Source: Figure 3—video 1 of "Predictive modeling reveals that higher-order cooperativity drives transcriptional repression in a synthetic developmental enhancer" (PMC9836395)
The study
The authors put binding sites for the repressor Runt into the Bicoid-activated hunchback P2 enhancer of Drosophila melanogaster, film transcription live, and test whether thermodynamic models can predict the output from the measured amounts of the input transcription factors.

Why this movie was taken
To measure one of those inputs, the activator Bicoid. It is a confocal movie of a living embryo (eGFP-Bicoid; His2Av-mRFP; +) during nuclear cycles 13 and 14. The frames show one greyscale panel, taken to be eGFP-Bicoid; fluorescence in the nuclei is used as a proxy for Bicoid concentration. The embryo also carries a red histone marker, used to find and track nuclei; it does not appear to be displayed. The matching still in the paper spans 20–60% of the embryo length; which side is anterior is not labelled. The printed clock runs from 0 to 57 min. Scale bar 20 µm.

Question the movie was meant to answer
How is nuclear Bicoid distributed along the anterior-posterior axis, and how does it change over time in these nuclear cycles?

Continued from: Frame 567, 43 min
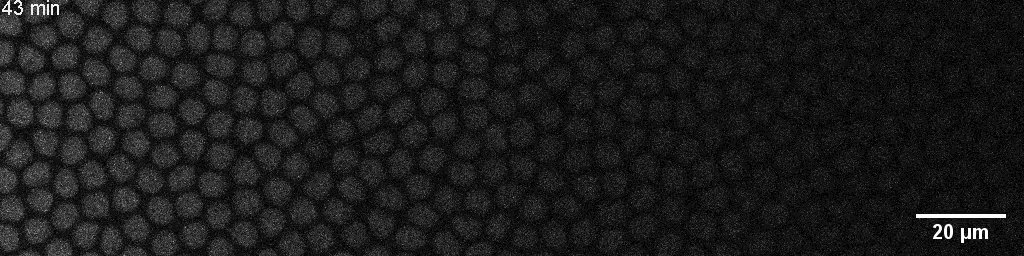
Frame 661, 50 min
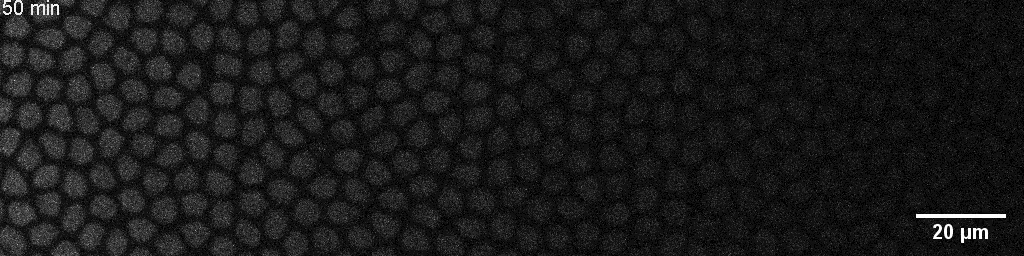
The cycle 14 nuclei still hold Bicoid above cytoplasmic levels, but they are losing their round outlines. Anterior nuclei followed throughout become more oval, angular or wedge-shaped while staying roughly 5.5 µm wide. One rounded nucleus turns wedge-like within the first few minutes and stays misshapen, so this is more than flicker. Known nuclear lengthening and crowding during cellularization probably deform them, although neither the membranes nor the nuclear depth is visible here. A changed focal plane through tilted or uneven nuclei is an alternative.

Bicoid concentration slips by several percent more, and the cytoplasm stays dark, so the envelopes remain intact and no mitosis begins. The anterior-to-posterior decline persists, leaving hunchback P2 with a weak input that still depends on position.

All the nuclei now drift posteriorly together, by about 1.4 µm at the anterior edge and 0.9–1.1 µm elsewhere. Earlier motion differed sharply with position along the axis; such a nearly uniform shift instead suggests that the whole surface or the embryo itself is sliding in the field, with only a small local component at the anterior edge.

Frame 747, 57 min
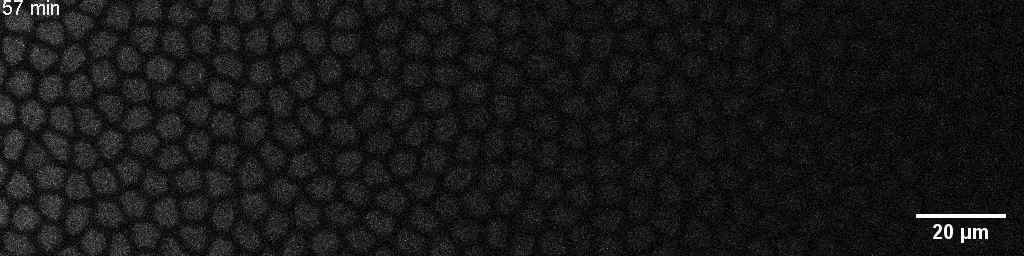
The cycle 14 nuclei keep losing Bicoid slowly as their packing grows more uneven. Nuclei followed throughout stay mostly near 5.5 µm wide but lose about 12–16% of their excess over the cytoplasm, which remains dark, so they still retain Bicoid behind intact envelopes, about 40 minutes after re-forming. Degradation as maternal supply wanes remains the likeliest cause, with bleaching and hidden lengthening as alternatives.

The wedge-shaped nucleus at the anterior edge elongates further over several minutes and stays that way, while its neighbour shrinks in cross-section and dims more than the rest. That neighbour is probably slipping partly out of the imaged plane, as nuclei jostle for depth during cellularization, rather than losing Bicoid selectively. The shared posterior drift has ended: anterior nuclei shift about 0.6 µm posteriorly and posterior ones about 1.2 µm anteriorly, so the layer now closes slightly toward mid-field.

The gradient still declines from anterior to posterior, but the posterior nuclei have almost merged with background. Through both cycles, position sets each nucleus's Bicoid input to hunchback P2, while the cell cycle gates it and slow loss scales it down.

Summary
In this syncytial embryo, nuclei take Bicoid from a shared, graded cytoplasm, and the division cycle repeatedly opens and closes that store. At 0 min no nuclei are visible, probably because mitosis had released Bicoid. Nuclei reappear from 1 min. Import outruns swelling until about 3 min, then concentration levels off and slips slowly to 10 min as nuclei reach about 7 µm. From about 11 min Bicoid escapes, first near mid-field and then toward both ends, and by 15 min only a diffuse gradient remains. Roughly twice as many, smaller nuclei form at 17–18 min, mid-field first, and refill to a plateau by about 20–22 min. From then to 57 min they lose Bicoid slowly without dividing. Degradation as maternal supply wanes is probable, though bleaching and unseen nuclear lengthening could contribute. A touching pair of nuclei fades out between 22 and 28 min, probably dropping from the cortex. From about 43–50 min many nuclei become oval or angular, probably through cellularization. hunchback P2 therefore receives an input set by position, gated by mitosis and weakened with time.

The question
Largely answered in relative terms. Nuclear Bicoid is highest at the end inferred to be anterior and falls smoothly toward the posterior. Measured as excess over the local cytoplasm, it fits a decay length of roughly 115–125 µm in both cycles. In each cycle it rises within minutes of nuclear reformation, plateaus and then declines slowly, collapsing at 11–15 min between cycles. The gradient flattens briefly at 18 min and is restored by 19 min. From 24 to 57 min its level falls by about 30–40% along the field while its decay length hardly changes, so the loss is nearly proportional everywhere. That fits degradation, dilution or bleaching, which this movie cannot separate. Absolute concentrations and the true loss rate need calibration, bleaching controls, nuclear depth and replicate embryos. Mitosis itself is inferred without the histone channel.

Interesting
1. Bicoid release and re-entry both begin near mid-field rather than in the Bicoid-rich anterior. Release lags by about 30 s at both ends; re-entry lags by about 30 s at the anterior end and 20 s at the posterior. I am fairly confident of both orders. A mitotic wave fits, but waves have been described as starting near the poles [PMC3813724], so a mid-field start is unexpected. The histone channel, alongside a nuclear-import reporter and a view of the whole embryo, would test it.

2. Cycle 14 nuclei regain roughly cycle 13 brightness although they are twice as numerous. If spherical, nuclei 5.5 rather than 7.2 µm wide have somewhat under half the volume, so total nuclear volume may be nearly conserved, which could help keep concentration steady. This is tentative, because depth is unseen. Three-dimensional volumes and calibrated Bicoid measurements, including in embryos with altered nuclear density, would test it.

3. After division, anterior nuclei move toward mid-field, then back, and later posterior nuclei spread the other way. Collective nuclear motion along the long axis after each mitotic front is known [PMC3813724]; elastic recoil of the cortex could drive it here. The motion is clear but its cause is a guess. Imaging actomyosin and nuclei together, with acute myosin inhibition, would test it.

4. A few nuclei fade while their neighbours stay bright: a touching pair vanishes by 28 min and a third falls to about half. Loss of nuclei from the cortex is known, singly or in pairs [PMC13197460], and fits well, but they could be leaking Bicoid. Depth stacks with the histone channel would test it.

